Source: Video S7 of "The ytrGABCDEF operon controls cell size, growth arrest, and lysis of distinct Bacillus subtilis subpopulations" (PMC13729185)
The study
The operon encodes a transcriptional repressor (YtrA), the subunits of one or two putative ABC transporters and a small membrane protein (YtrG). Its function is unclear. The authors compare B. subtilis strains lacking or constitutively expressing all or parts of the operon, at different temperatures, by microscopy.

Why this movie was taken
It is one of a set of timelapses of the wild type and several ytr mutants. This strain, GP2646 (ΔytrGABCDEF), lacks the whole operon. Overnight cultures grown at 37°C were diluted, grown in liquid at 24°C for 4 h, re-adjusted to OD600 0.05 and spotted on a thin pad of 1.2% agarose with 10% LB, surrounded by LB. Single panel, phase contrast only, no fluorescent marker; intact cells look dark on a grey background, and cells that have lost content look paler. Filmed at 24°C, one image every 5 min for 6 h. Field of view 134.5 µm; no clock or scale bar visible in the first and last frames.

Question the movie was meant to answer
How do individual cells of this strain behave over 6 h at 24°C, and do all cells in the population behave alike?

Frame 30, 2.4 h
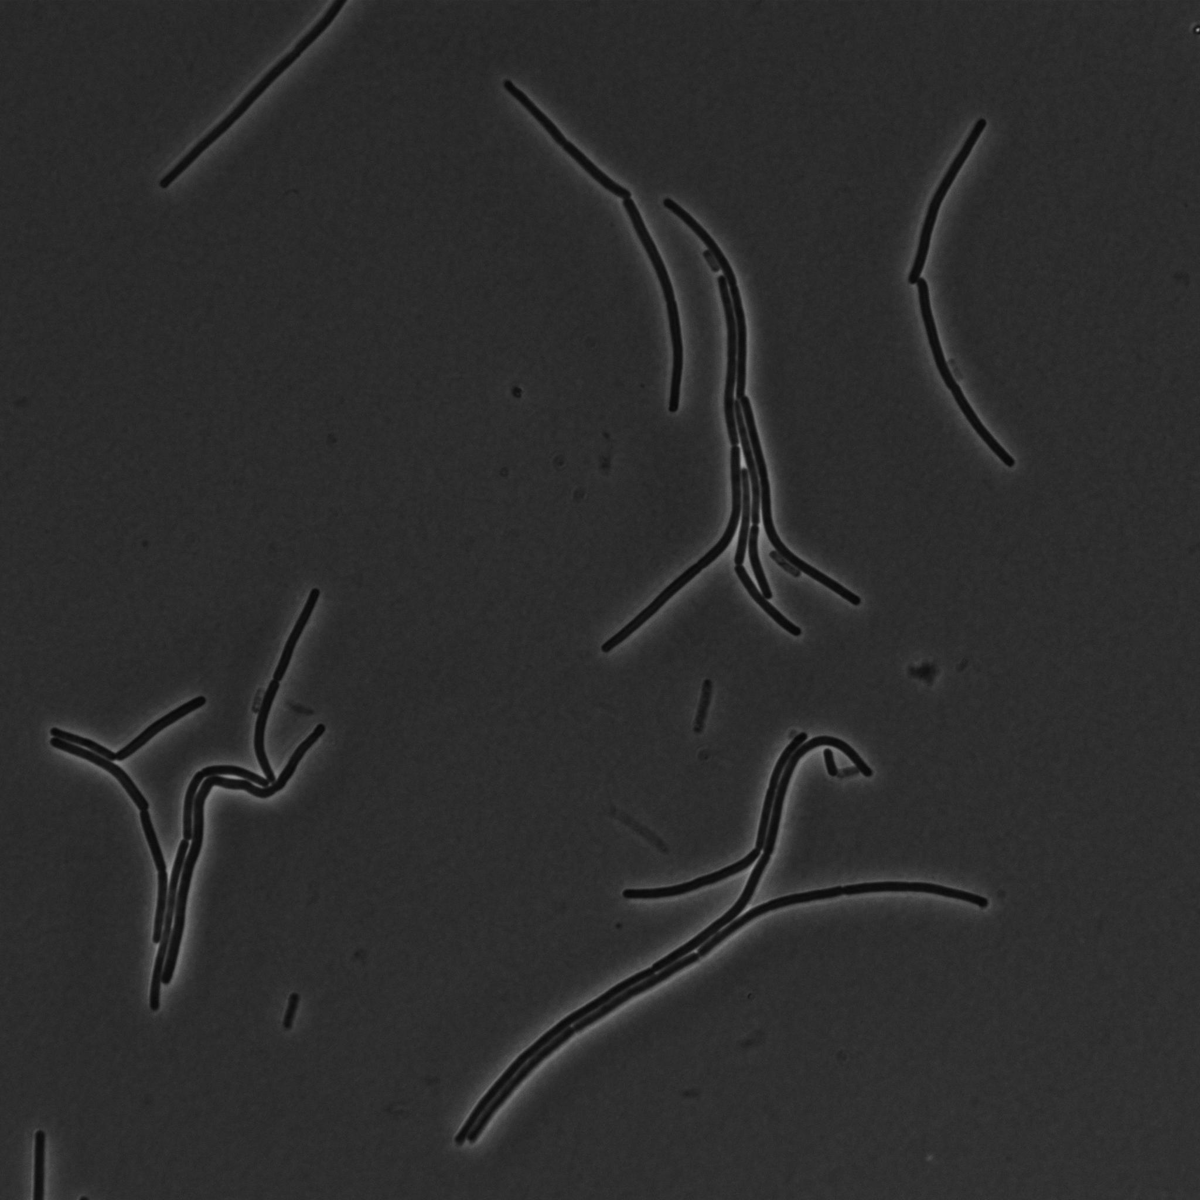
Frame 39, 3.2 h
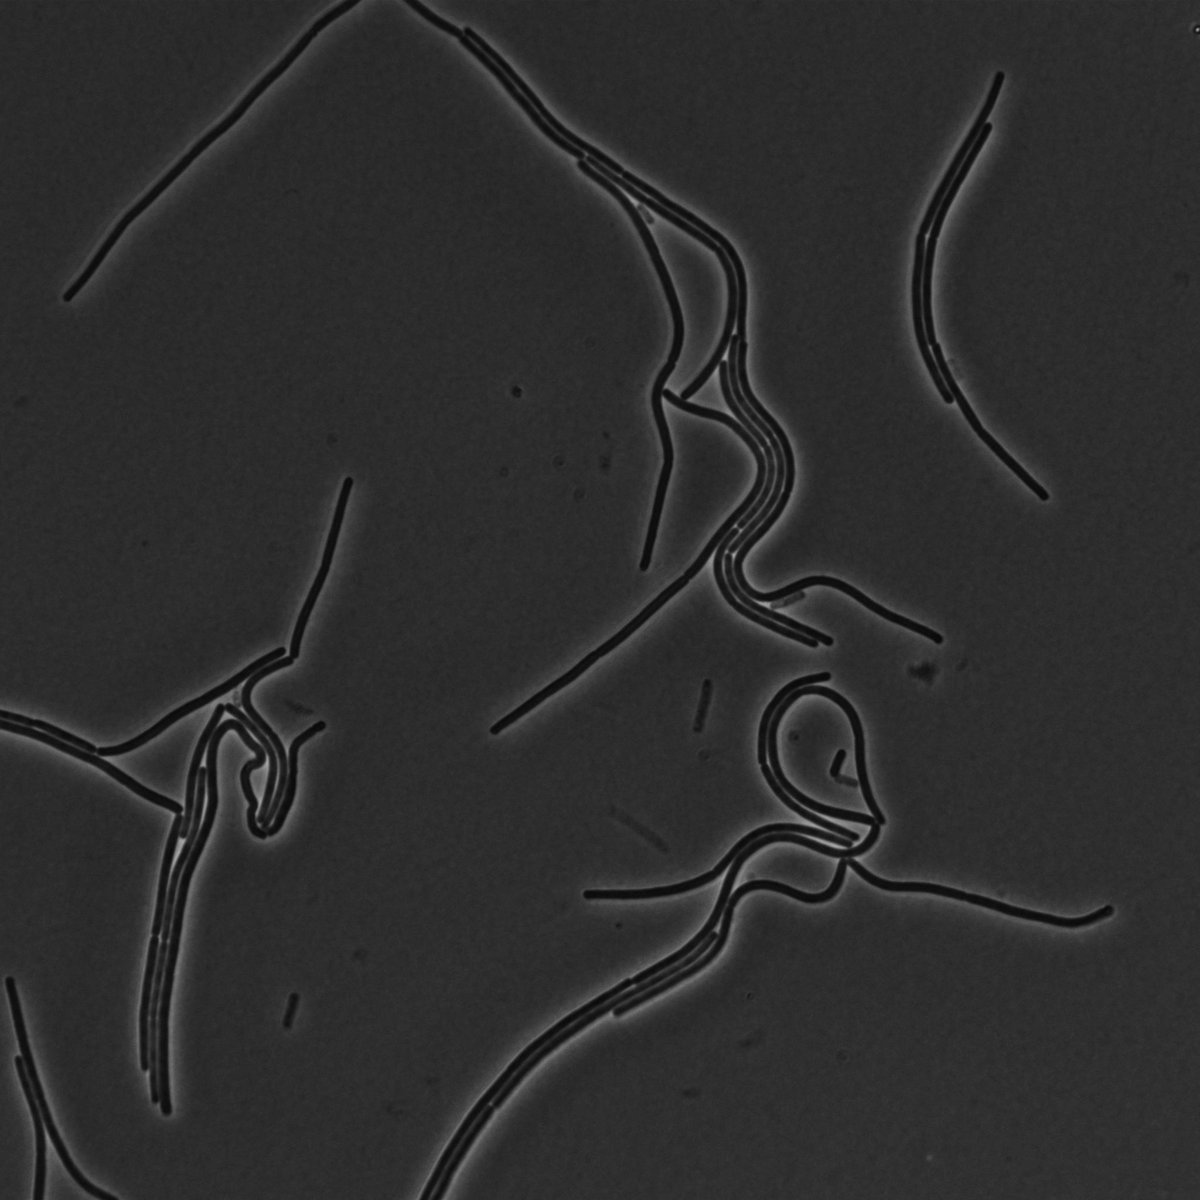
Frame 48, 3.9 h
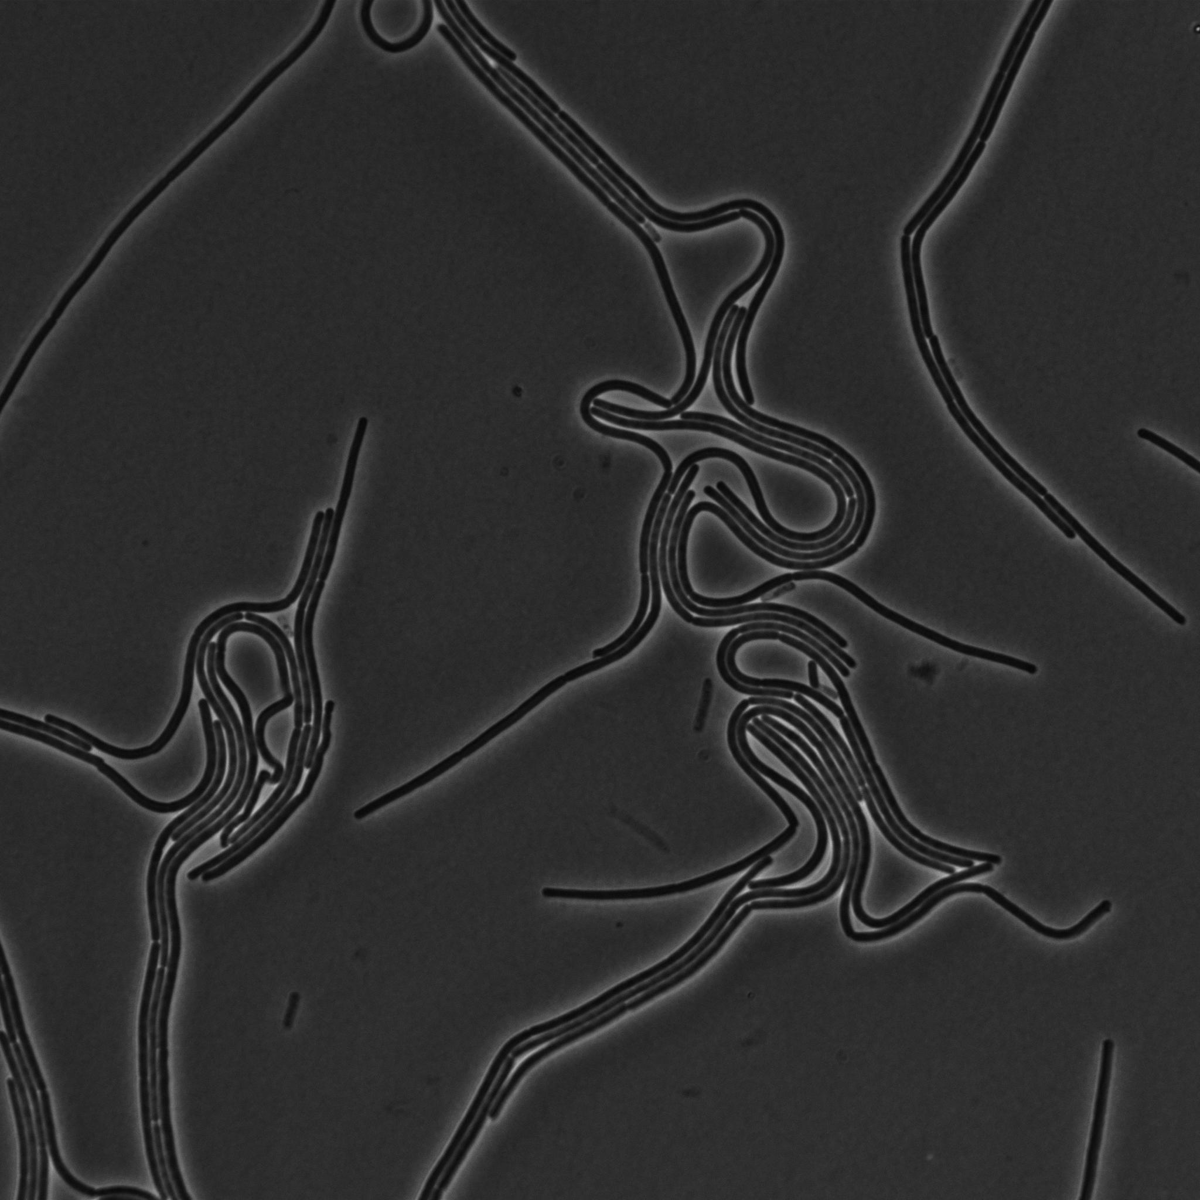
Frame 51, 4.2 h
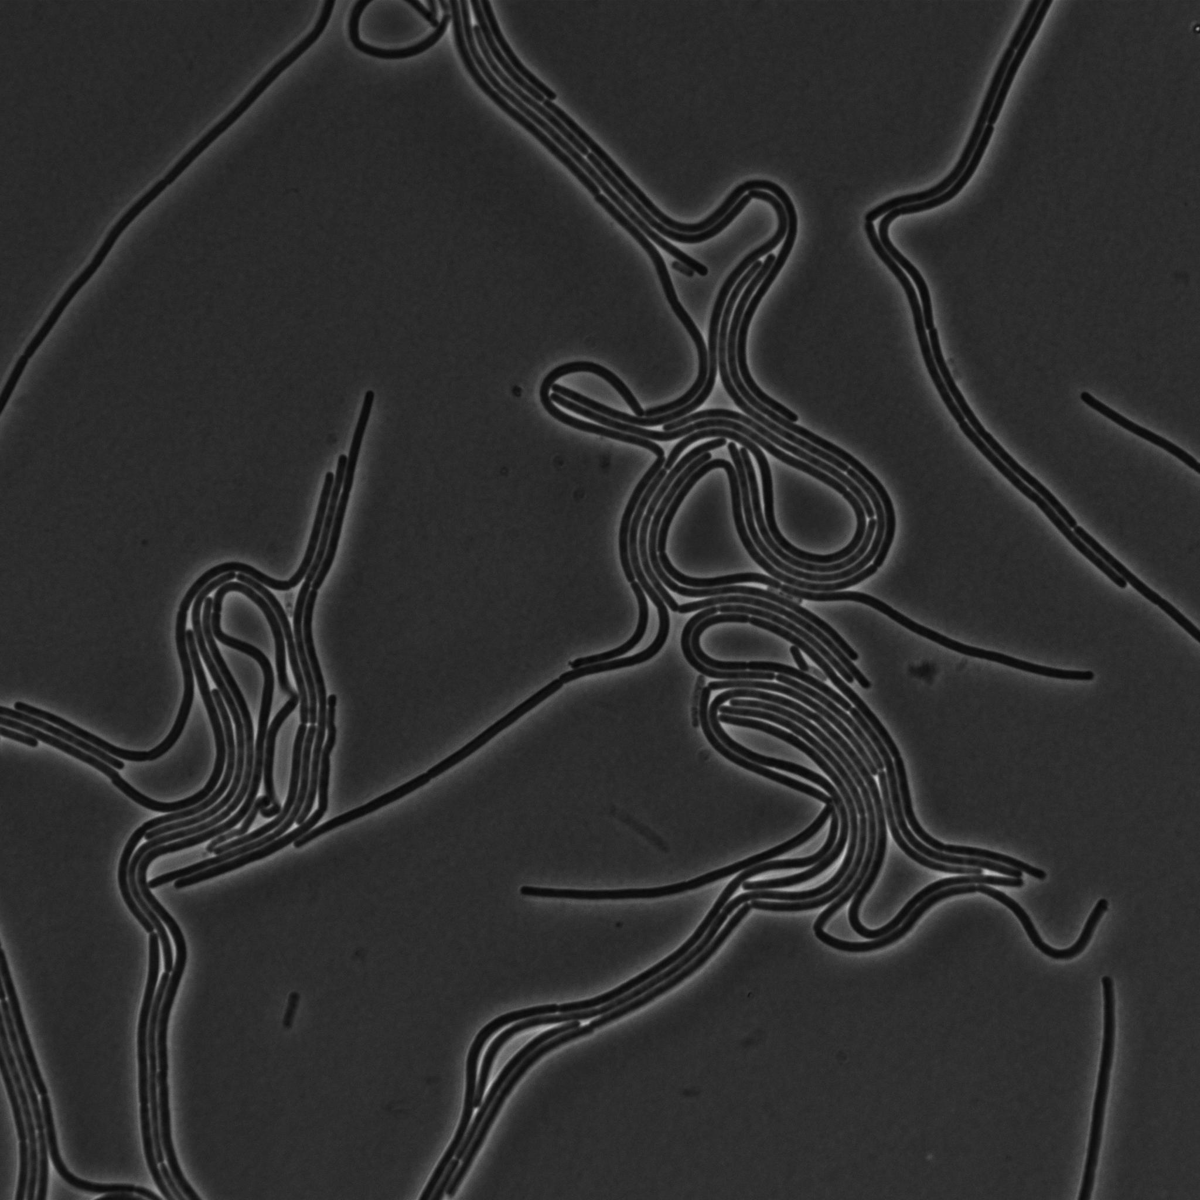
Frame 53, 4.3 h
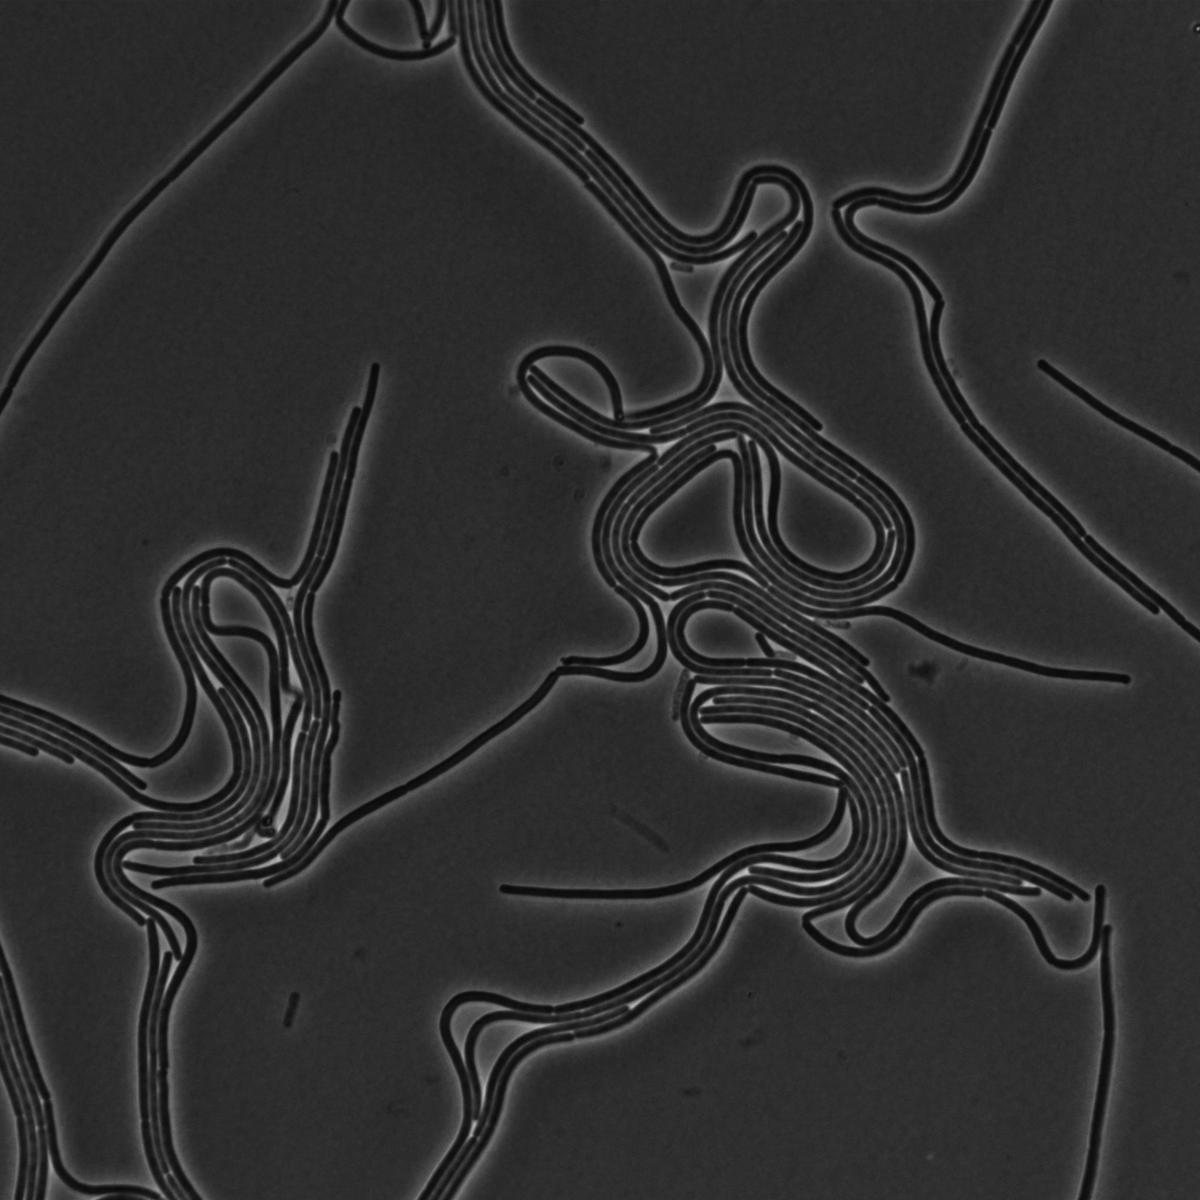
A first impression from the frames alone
Stalled cells lose content when growing chains press on them, while growing cells tolerate far tighter bending and packing. Seen: the short dark rod is bent by its neighbour's tip at about 1.8-1.9 h and is pale by 2.0 h. The grey rod turns patchier when the lower bundle swells onto it at about 4.1 h. The isolated short rod dims slowly, then looks thin and pale once the hairpin pushes it at about 5.3 h. A fourth stalled cell is pushed about for hours and stays dark. Hundreds of growing cells are bent and squeezed harder, yet only one visibly lyses. Inference: a stalled cell may be intact but mechanically fragile (no wall repair, low turgor or a weak membrane), so contact exposes hidden damage. Alternatives: the cells were already leaking and contact was coincidental, which becomes likely as the field fills, or the neighbour's halo exaggerates the third loss.

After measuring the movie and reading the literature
One stalled cell fades when a neighbour hits
In one movie of Bacillus subtilis, one of three proposed stalled cells faded within about ten minutes of being bent by a growing neighbour; glare from neighbours may account for the other two, and 7 of 8 pushed stalled cells in sister movies stayed dark.

The first reader proposed that stalled Bacillus cells lose their contents when growing chains press on them. The cause cannot be tested here: there is no leakage dye, no second field of this strain and no pushing without growing neighbours. What can be counted is one supported case of three, and 7 of 8 touched stalled cells in sister movies that stay dark.

The supported case is the short rod beside the central chain. It does not grow and fades slightly for almost two hours (contrast 35 to 30 grey levels). A neighbour's tip reaches it at frame 23 and bends it into a V at frame 24; contrast falls to 26 and then 20, mostly outside the neighbour's halo. Afterwards it is patchy and outlined, and paler than 99% of growing-cell ridges. Not every measure agrees: subtracting the expected halo gives no loss (29.7 before, 41-46 after), and the ratio to halo rises only from 0.38 to 0.44-0.47. I think the loss is real because it starts before the halo and the ghost-like look lasts.

The grey rod was pale in the first frame and flat for three hours before contact. Its ratio to the expected halo is 0.53-0.58 before and 0.54-0.65 after, so no sustained extra loss is shown. The lower-left rod faded by a fifth over five hours untouched. When the hairpin arrives its core also turns paler than live cells, but its ratio stays at 0.43-0.48: halo is enough, though a small loss is not excluded. The dark comparison cell mostly hung in open space and says little.

In the ytrA, ytrC and ytrD movies 7 of 8 touched stalled cells stay dark and one is ambiguous, some followed briefly; 37 of 70 automated candidates were not viewed. An isolated ytrA cell lost half its contrast near frames 38-40 with nothing near it. Untouched losses are rare, about nine in 8,250 cell-frames with pooled strains, and none of four cells in this movie, so coincidence in the first cell is unlikely but possible.

The paper describes small cells that lyse through autolysins, states no lysis in this strain, and does not discuss contact. My reading: a stalled cell that was already fading may have been finished off by bending. A general fragility of stalled cells is not supported.

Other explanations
1. General fragility revealed by contact. For: A; C's core also becomes paler than 99% of live ridges; no untouched loss above threshold in this movie before contact. Against: B and C unchanged relative to halo, 7 of 8 pushed cells elsewhere stay dark. About 10%.
2. Coincidence in A. For: already fading by about 14%; untouched losses occur. Against: timing within 5-10 min of bending. About 28%.
3. Halo or overlap explains A too. For: subtractive test shows no loss, and the ratio rises only from 0.38 to 0.44-0.47. Against: fall at frames 23-24 mostly outside the halo, lasting patchy ghost look. About 10%.
4. A lifted or rolled out of focus. For: no z-stack. Against: crisp outline for over an hour. About 5%.
5. Fragility only in this strain. Not excluded; a single movie, a single case.

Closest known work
Nearest paper opened: PMC13729185 (source). Same: stalled small cells that lyse, in these movies. Different: contact is not considered. What is left as new: one stalled cell of this strain that fades as a neighbour bends it.
Not opened, search hits only: PMC5736721, nanopillars rupture growing Bacillus cells, tested against spores (mechanical, but a sharp surface); PMC4208374, mechanical forces in E. coli microcolonies, about invasion into the agarose; PMC5364506, phase-contrast halo as an artefact.
No paper on growing neighbours lysing stalled bacteria was found in 5 searches, a limited search.

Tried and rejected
First crops and ROIs used thumbnail coordinates without the label offset and mostly missed the cells; checks and the ROI traces of a check are discarded. The halo correction of a check drifted in several frames and a check replaces it; a check is kept only for A before the halo and for the comparison cell. Subtractive and ratio halo corrections disagree for A; live cells in bundles do not brighten additively, so the subtractive one is not decisive, but it counts against A. Automated contact flags include false contacts and fixed-position traces fall when a cell is pushed away (for example S8 485,535 from 0.87 to 0.42-0.61 and S2 154,333 from 0.72 to 0.49), so repeats were judged by eye. The claim that only one growing cell visibly lyses was not checked.

